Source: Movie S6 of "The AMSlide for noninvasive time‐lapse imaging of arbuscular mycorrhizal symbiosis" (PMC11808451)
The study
The authors built a 3D-printed chamber, about the size of a microscope slide and with a coverslip window, in which whole plants grow in sand or another substrate and their intact roots can be imaged repeatedly by confocal microscopy. It was designed for following arbuscular mycorrhizal fungi in roots.

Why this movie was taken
It is part of a test of the chamber for root research without the fungus. A rice plant was grown in the chamber type AMSlide 3 for 12 days, then cells of a root tip were filmed. The plant expresses two markers: eCFP-Lti6a, a plasma membrane marker (cyan), and H2B-mCherry, a histone marker that labels chromatin (red). There is a single panel. Each frame is a summed projection of a 2 µm deep volume, taken every 30 s for 27 min; the clock is printed in minutes. Scale bar 10 µm.

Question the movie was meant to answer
Can the chromatin and cell boundaries of individual root tip cells be followed over minutes in an intact plant in this chamber, and what, if anything, changes in them?

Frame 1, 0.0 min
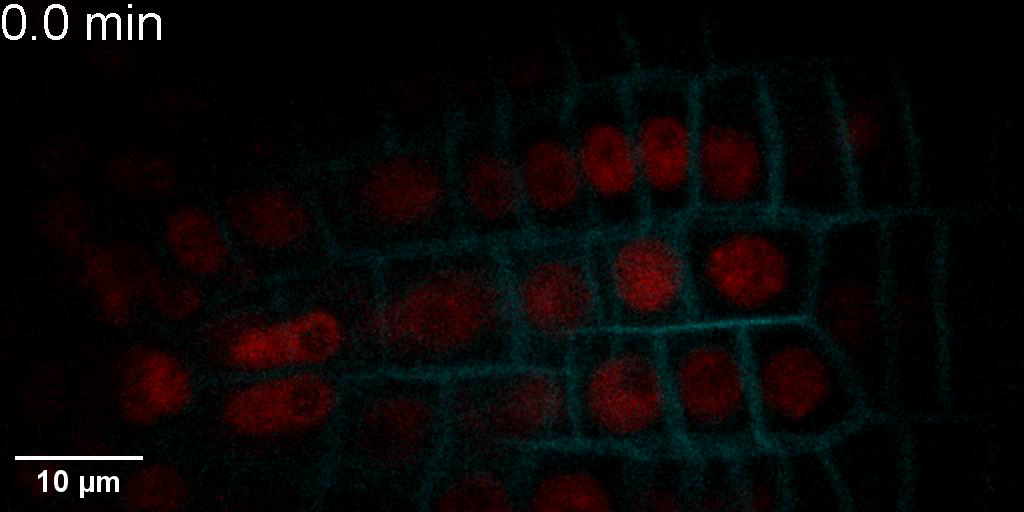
This is the dividing tissue of a living rice root tip, where cells multiply in files, each fixed to its neighbours by shared walls. Growth therefore depends on copying the chromosomes, separating them, and building a new membrane and wall between the daughters. H2B-mCherry is built into nucleosomes, so it reports how chromatin is packed and moved. eCFP-Lti6a outlines each cell and should reveal a new partition as it matures. The test is whether an intact plant keeps carrying out these processes in the chamber while it is imaged.

At the start, nearly all visible cells appear to be in interphase: their chromatin fills rounded or oval nuclei, several with a dark hollow that is probably the nucleolus, which excludes most histone. Short cells with large nuclei fit a meristem. Two closely spaced, similar nuclei in the upper file may be sisters from a recent division. Two files lie side by side inside a shared curved end, separated by a thin, sharp membrane line, suggesting that a lengthwise division once doubled a single file.

The large end nucleus of the middle file has unusually clumped chromatin without an obvious nucleolus. It could be approaching mitosis, but one frame cannot distinguish early condensation from ordinary interphase texture. No separated chromosomes or metaphase plate are visible yet.

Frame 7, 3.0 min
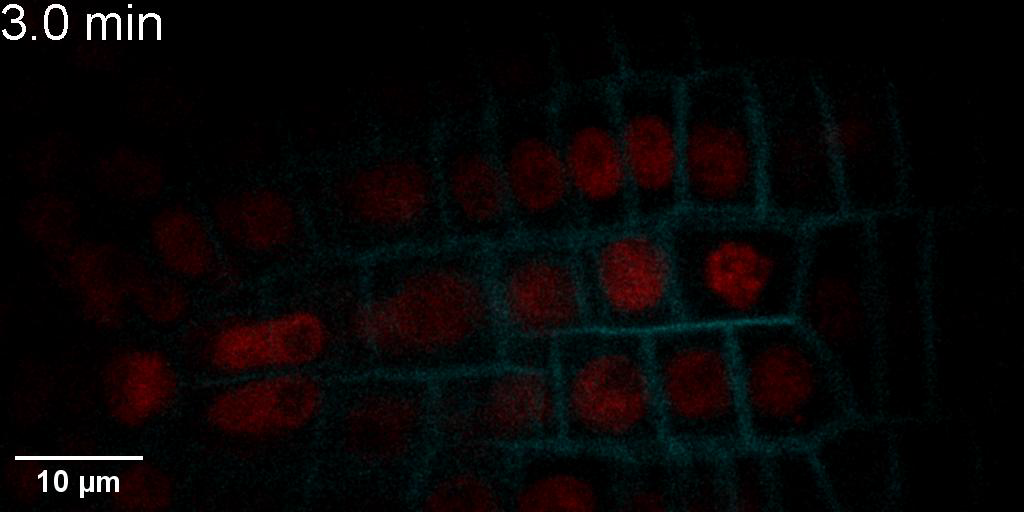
The end cell of the middle file is entering mitosis, which settles the earlier doubt: its clumped chromatin was prophase condensation. Over the first two minutes its H2B-mCherry resolves into coarser, brighter clumps with darker gaps, while the nucleus keeps almost its full size. The change then speeds up: by 2.5 min the smooth oval has become angular, and by 3.0 min the chromatin has drawn into a compact, lobed mass, about 5 µm wide instead of 6.

Condensin-driven compaction probably explains the slow phase. The abrupt loss of the rounded outline suggests that the nuclear envelope has broken down, letting spindle microtubules reach the chromosomes, as at prometaphase in other plant cells. Neither envelope nor microtubules are labelled, so this is inferred. No metaphase plate has formed.

Neighbouring nuclei keep their interphase shape and texture, so mitotic entry is this cell's own event, rather than a general stress response or a focus shift.

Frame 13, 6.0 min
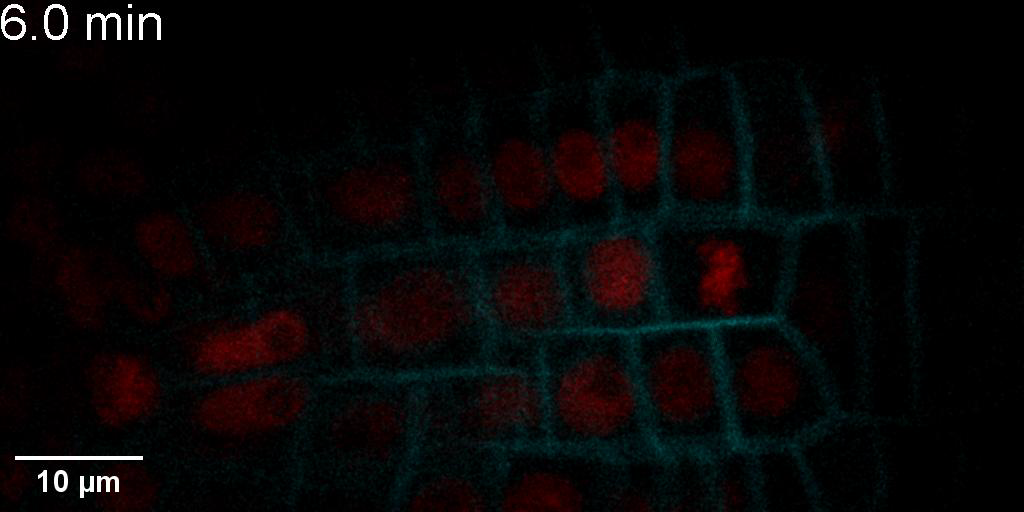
The dividing cell is bringing its chromosomes to its equator, moving through prometaphase toward metaphase. Between 3.0 and 4.5 min, the rounded H2B-mCherry cluster draws in from both ends of the cell. It then stretches across the file, and by 6.0 min it is an upright band about 4 µm thick and 5 to 6 µm tall, near mid-cell. Its edges are still ragged, with chromatin projecting from the band, so some chromosomes or long arms are probably not yet aligned and the plate is incomplete.

Spindle microtubules pulling on kinetochores from both poles would explain this: compaction alone should shrink the mass in every direction, but here it narrows along the file and lengthens across it. The unlabelled spindle therefore probably lies along the file. If that holds, division would add a cell to the file's length, unlike the lengthwise division inferred earlier.

eCFP-Lti6a shows no new partition, as expected before chromosome separation, and the neighbouring nuclei remain in interphase.

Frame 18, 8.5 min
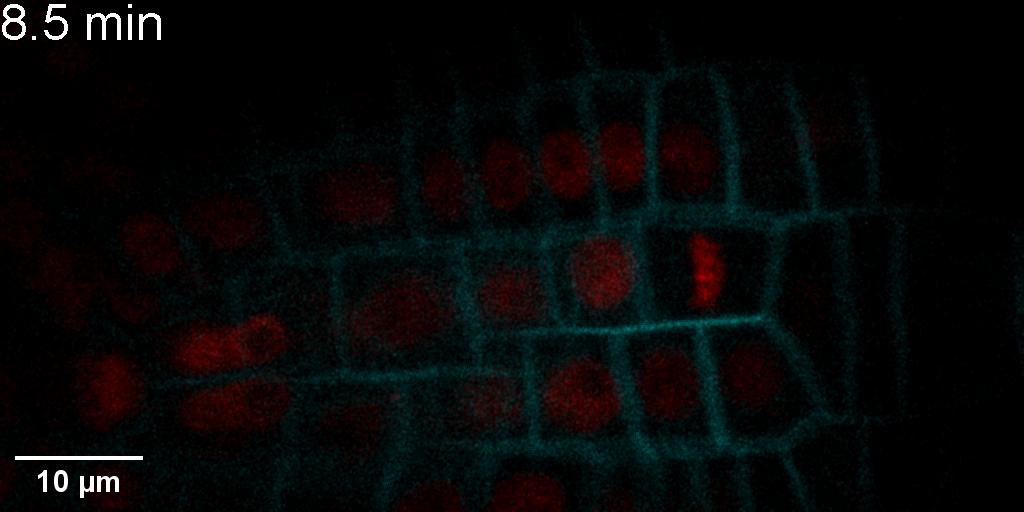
The dividing cell has now reached metaphase, about 5.5 min after the probable envelope breakdown. Its H2B-mCherry band thins from nearly 4 µm to about 2.5 µm along the file, while its extent across the file stays near 6 µm. Uneven projections persist until about 7.5 min, especially on the side facing the curved end, then draw in by 8.5 min to leave a compact, fairly smooth plate.

This narrowing fits the last chromosomes reaching the equator and their trailing arms being gathered in. Further condensation or slight rotation of the plate could contribute. The plate stays midway between the cell's end walls, strengthening the case for a spindle along the file. Balanced kinetochore pulling probably holds it there while the spindle checkpoint, known from other plant cells, awaits complete attachment.

The chromatin is still one undivided band, so anaphase has not visibly begun; eCFP-Lti6a shows no partition, and neighbouring nuclei remain in interphase.

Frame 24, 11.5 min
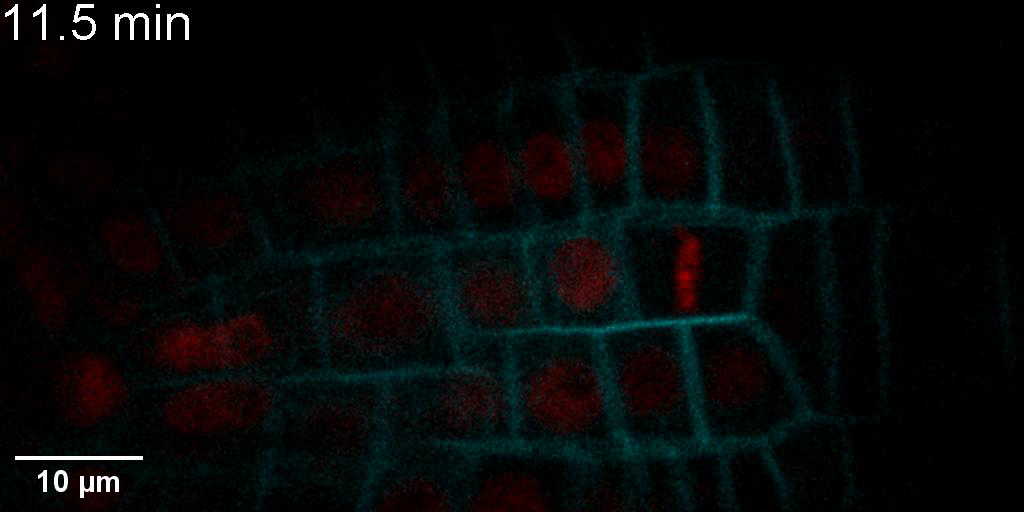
The dividing cell is holding at metaphase, its sister chromatids apparently still joined. Over three minutes its H2B-mCherry plate tightens from about 2.5 to 2 µm along the file, mostly by 10.0 min, and extends slightly across it. It then changes little, staying near mid-cell as one undivided band.

Opposing kinetochore pulls balanced by sister cohesion would produce this steady position. The last thinning probably reflects tighter alignment, though a plate turning more edge-on would look similar. A small projection at the plate's edge next to the upper file, clear from 10.5 min, is probably a chromosome arm extending beyond the spindle rather than an unattached chromosome. The hold fits a spindle checkpoint not yet satisfied, or one satisfied with cohesin cleavage still to follow; these markers cannot tell which.

The whole tissue shifts about 1.5 µm together, so root growth elsewhere or drift is moving it, not local cell elongation. No partition has appeared, and neighbouring nuclei remain in interphase.

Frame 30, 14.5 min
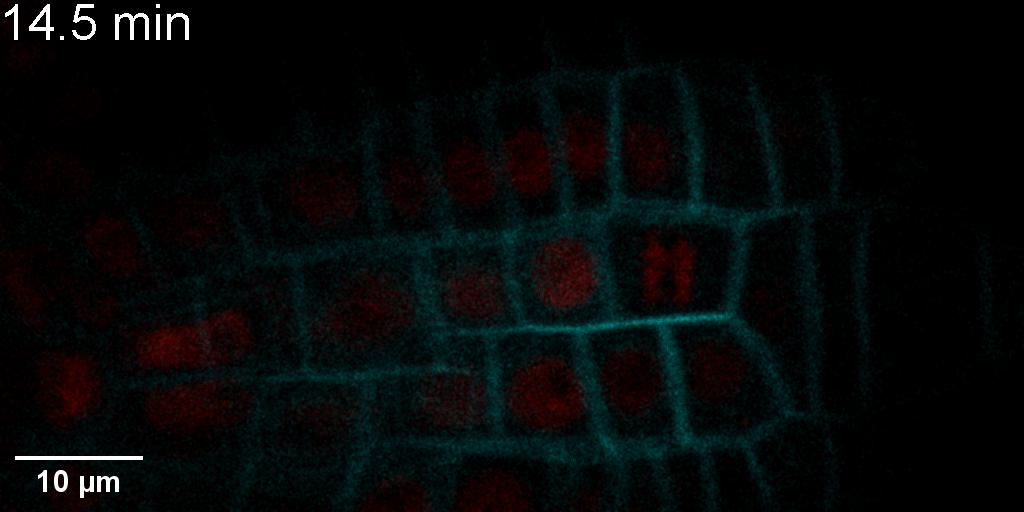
The dividing cell has entered anaphase, splitting its sister chromatids into two sets. Until 13.0 min the H2B-mCherry plate stays about 2 µm thick, with only its ragged arm ends shifting. It broadens slightly by 13.5 min, reaches nearly 3 µm with a faint central split at 14.0 min, and forms two parallel bands about 2.4 µm apart by 14.5 min.

After about five minutes of metaphase, this abrupt, plate-wide separation fits satisfaction of the checkpoint, with separase then cleaving cohesin and kinetochore microtubules pulling the sisters apart. Those molecules are not labelled. Faint chromatin still joins the bands, probably trailing arms rather than a persistent bridge, though later separation must show which.

The sets part along the file, confirming the spindle direction inferred earlier. Each band is dimmer than the plate, as expected when its chromatin is shared between two sets. eCFP-Lti6a shows no partition between them yet, and neighbouring nuclei remain in interphase.

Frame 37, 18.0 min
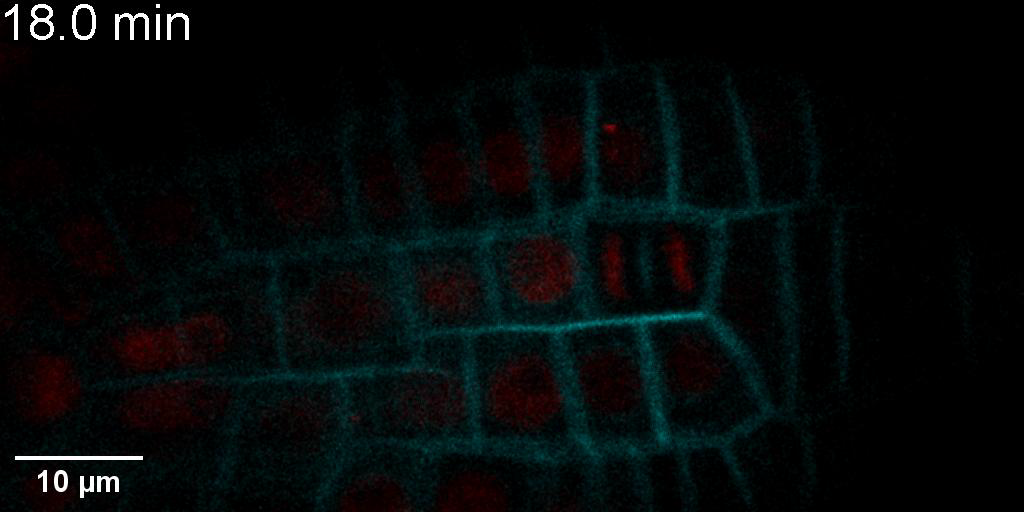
The dividing cell has finished pulling its chromosomes apart and begun cytokinesis. The sister H2B-mCherry sets move from about 2.4 to 4.2 µm apart in the first minute, then slow and level off near 5.2 µm by 17.0 min. They stop well short of the end walls: each set rests roughly halfway between mid-cell and its end wall, leaving more than 2 µm of cytoplasm behind it. Spindle shortening at the poles and sliding in the midzone could both contribute to the separation. The faint chromatin link has almost gone by 15.0 min and is absent by 15.5, so it was trailing arms, not a persistent bridge. The ragged sets then tighten into smoother, shorter bands, consistent with early telophase, though no rounded nuclei have re-formed.

eCFP-Lti6a now marks a new membrane midway between them: a faint trace at 15.5 to 16.0 min becomes a distinct line by 17.0 min. Its signal rises about threefold from 16.0 to 18.0 min while the cell's end wall barely brightens, so membrane is accumulating there. This is probably the young cell plate, built from vesicles that an unlabelled phragmoplast guides to the midzone. Its visible part stops short of the side walls, so the daughters do not yet appear fully partitioned. Neighbouring nuclei remain in interphase.

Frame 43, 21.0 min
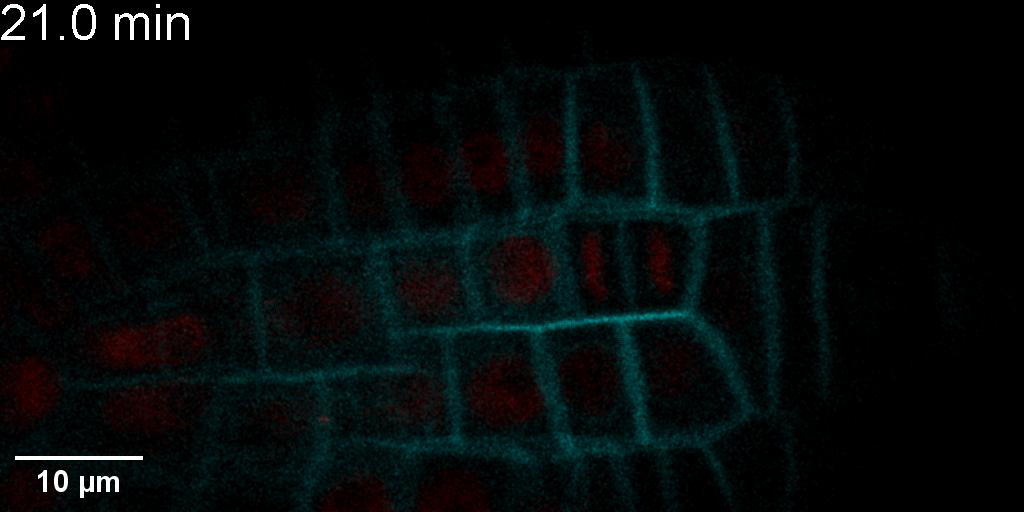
The dividing cell is extending its new partition to its side walls and swinging it into a new angle, while its sister chromosome sets stay parked between mid-cell and the end walls. The eCFP-Lti6a line grows from about 4.5 to 5 of the cell's 7 µm at 18.0 min to about 6.5 by 20.0, close to both side membranes, each edge advancing roughly 0.5 µm/min. This outward growth is typical of a plant cell plate, whose expanding phragmoplast adds vesicles at the rim. The markers cannot show whether the membranes have fused with the parental walls, so complete separation is unproven.

Meanwhile the partition tilts, from about 4° at 18.0 min to 9° by 20.5 min, until it runs nearly parallel to the nearest cross-wall in the lower file; both chromosome sets lean the same way by 21.0 min. The existing cross-wall does not turn, so the plate is pivoting within the cell, probably as phragmoplast guidance or tension brings its edges to particular sites; a slanted plate sampled at a slightly different depth is less likely. Its lower edge ends roughly 0.5 to 1 µm to one side of that cross-wall, so the two walls are close but not exactly opposite. Plant cells usually avoid four-way junctions, though nothing here shows that avoidance drives the pivot.

The H2B-mCherry sets remain about 5 µm apart as narrow, slightly curved bands. Interphase nuclei dim too, while membranes do not, so bleaching and some shift in depth are likelier than decondensation. Telophase nuclei have not yet rounded.

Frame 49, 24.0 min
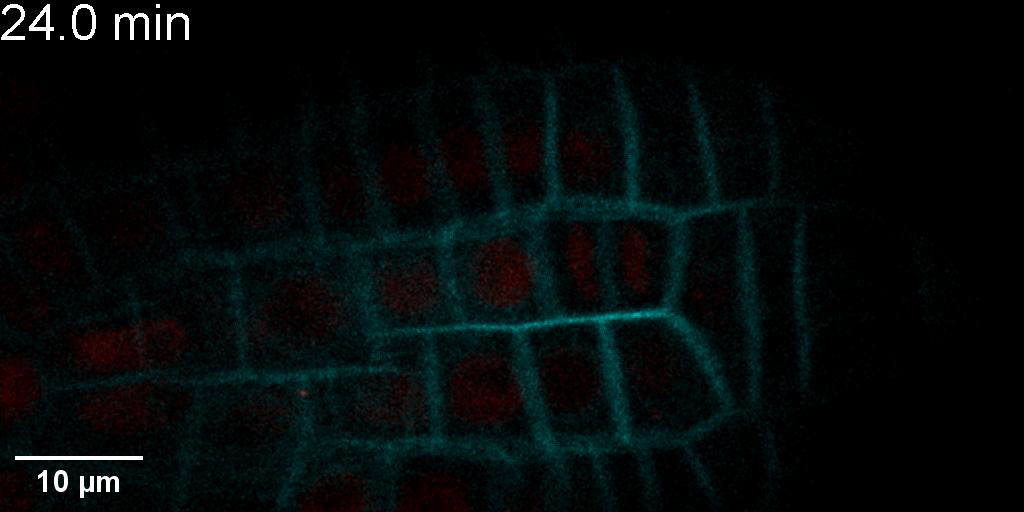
The daughter chromosome sets are rebuilding into nuclei and moving back toward the new partition, which marks later telophase. Little changes until 21.5 min; then their spacing closes steadily from about 5 to 4 µm by 24.0 min. The mother cell keeps nearly the same length, so the sets are moving within their daughters rather than being pushed together by a shrinking cell.

Each H2B-mCherry set also broadens along the file from about 1.5 to 2 µm and becomes a smoother, narrow oval. Chromatin loosening as a nuclear envelope re-forms would explain this, though slight rotation could add width. Sister nuclei also approach the cell plate in other plant cells, where microtubules and motors move them. Something similar is probable here, perhaps helped by relaxation after the spindle disassembles.

The eCFP-Lti6a partition persists across the cell and looks broader, from maturation or tilt; fusion remains unproven. Neither daughter shows a nucleolus yet, and the neighbours stay in interphase.

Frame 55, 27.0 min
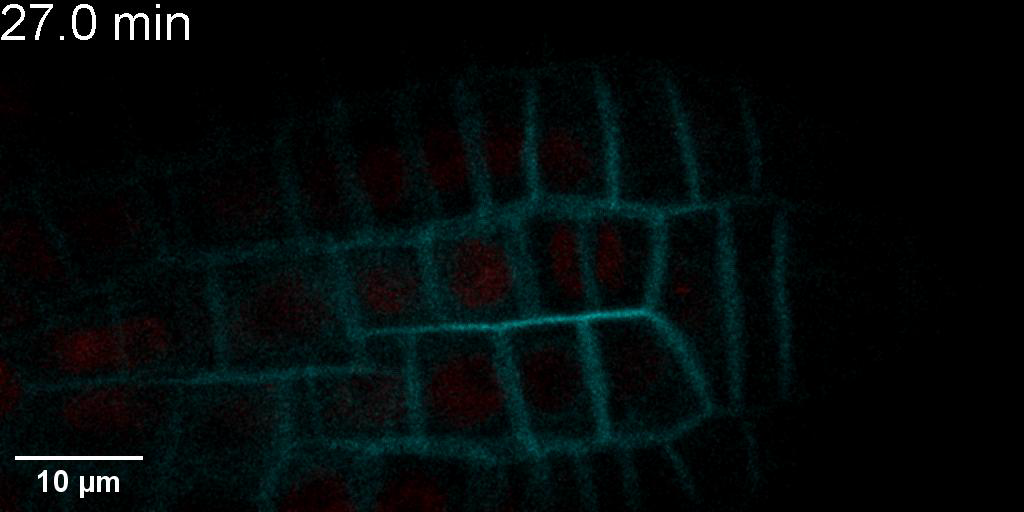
The two daughters are still in late telophase, drawing their re-forming nuclei closer to the new partition. The H2B-mCherry ovals close from about 4.2 to 3.4 µm apart, with only a slight slowing in the last minute, while the mother cell's outer walls keep their spacing. The movement therefore continues within each daughter and may not be over. The daughter nuclei stay narrow, with little further broadening and no clear nucleolus, so recovery to interphase is incomplete.

The eCFP-Lti6a partition looks sharper by 26.5 to 27.0 min, so its earlier broadening was probably tilt in depth or focus rather than lasting maturation. It keeps its slant and reaches both side membranes, but fusion and a sealed wall remain unproven.

The tissue keeps sliding as a block along the root axis, at about 0.5 µm/min, and neighbours remain in interphase. Thus one cell in this intact root has gone from prophase to two partitioned chromatin sets in 27 min, adding a cell to its file. Completing mitosis argues that imaging did not block division, though one cell cannot establish a normal rate.

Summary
A root tip meristem grows by adding cells to files whose shared walls prevent cells from moving past one another. Each division must therefore separate the chromosomes and build a new partition in place. One cell, at the end of the middle file, did this during the movie.

Its H2B-mCherry chromatin was clumped at 0 min and lost its rounded outline by 2.5 to 3.0 min, probably as the nuclear envelope broke down. The chromosomes gathered at mid-cell by 6.0 min, formed a compact metaphase plate by 8.5 min, and held there until sister sets separated along the file at 14.0 to 14.5 min. The sets were about 5 µm apart by 17.0 min, each halfway between mid-cell and an end wall. eCFP-Lti6a showed a new membrane between them from 16.0 to 17.0 min, reaching near both side walls by about 20.0 min and pivoting to a slant of about 10° as it grew. The daughter chromatin then broadened and moved back toward this partition, remaining in late telophase at 27.0 min. Neighbouring nuclei stayed in interphase.

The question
Yes: the movie clearly shows that chromatin and cell boundaries can be followed in individual cells of an intact root over minutes. Chromatin passes from prophase (0.0 min) through alignment (6.0 to 8.5), anaphase (14.0 to 14.5) and telophase (21.0 to 27.0). The boundary change is the partition first seen at 16.0 min and nearly complete by 20.0 to 21.0.

The answer is partial for wider claims. Interphase nuclei lose over half of their H2B-mCherry signal, while most established membranes grow brighter in eCFP-Lti6a. Bleaching explains nuclei that fade at constant size; others also shrink in the section, so the imaged depth shifts too, and brightness cannot be compared across the whole movie. The tissue also slides about 12 µm as a block, at 0.3 to 0.5 µm/min. Root growth could do this, since a root tip of the same line in the companion movie advances at about 0.8 µm/min, but stage drift is not excluded. Longer filming may need tracking and less light. Membrane fusion and return to interphase are not shown. A single division without a control cannot establish that the chamber leaves division timing normal.

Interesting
First, the daughter chromatin sets moved from about 5.2 to 3.4 µm apart after 21.5 min while the mother cell kept its length. This could be active nuclear positioning beside the new plate, or relaxation after spindle disassembly. The movement is fairly certain, its cause is not. Microtubule and actin markers, with mild inhibitors, could separate these.

Second, the partition pivoted while it grew, from nearly square across the file at 16.0 min to a slant of about 10° by 21.5 min, parallel to the nearest cross-wall of the lower file. Its lower edge ended roughly 0.5 to 1 µm beside that cross-wall, not exactly opposite it. Guidance toward a preset division site, or tension along the plate, could turn it; whether this serves to avoid a four-way junction is a guess. The pivot is fairly certain in this plane, but a depth change could add to it. Three-dimensional stacks with a preprophase band or division-site marker would test it.

Third, the lengthwise membrane between the middle and lower files lies in two stretches, offset by roughly 3 µm, and beyond the curved end the cells span the width of both files. Neighbouring parent cells may have divided lengthwise independently, adding files at different positions. This is a moderate confidence inference, because wall curvature could mimic it. Serial sections, long-term lineage tracking and cell identity markers would test it.

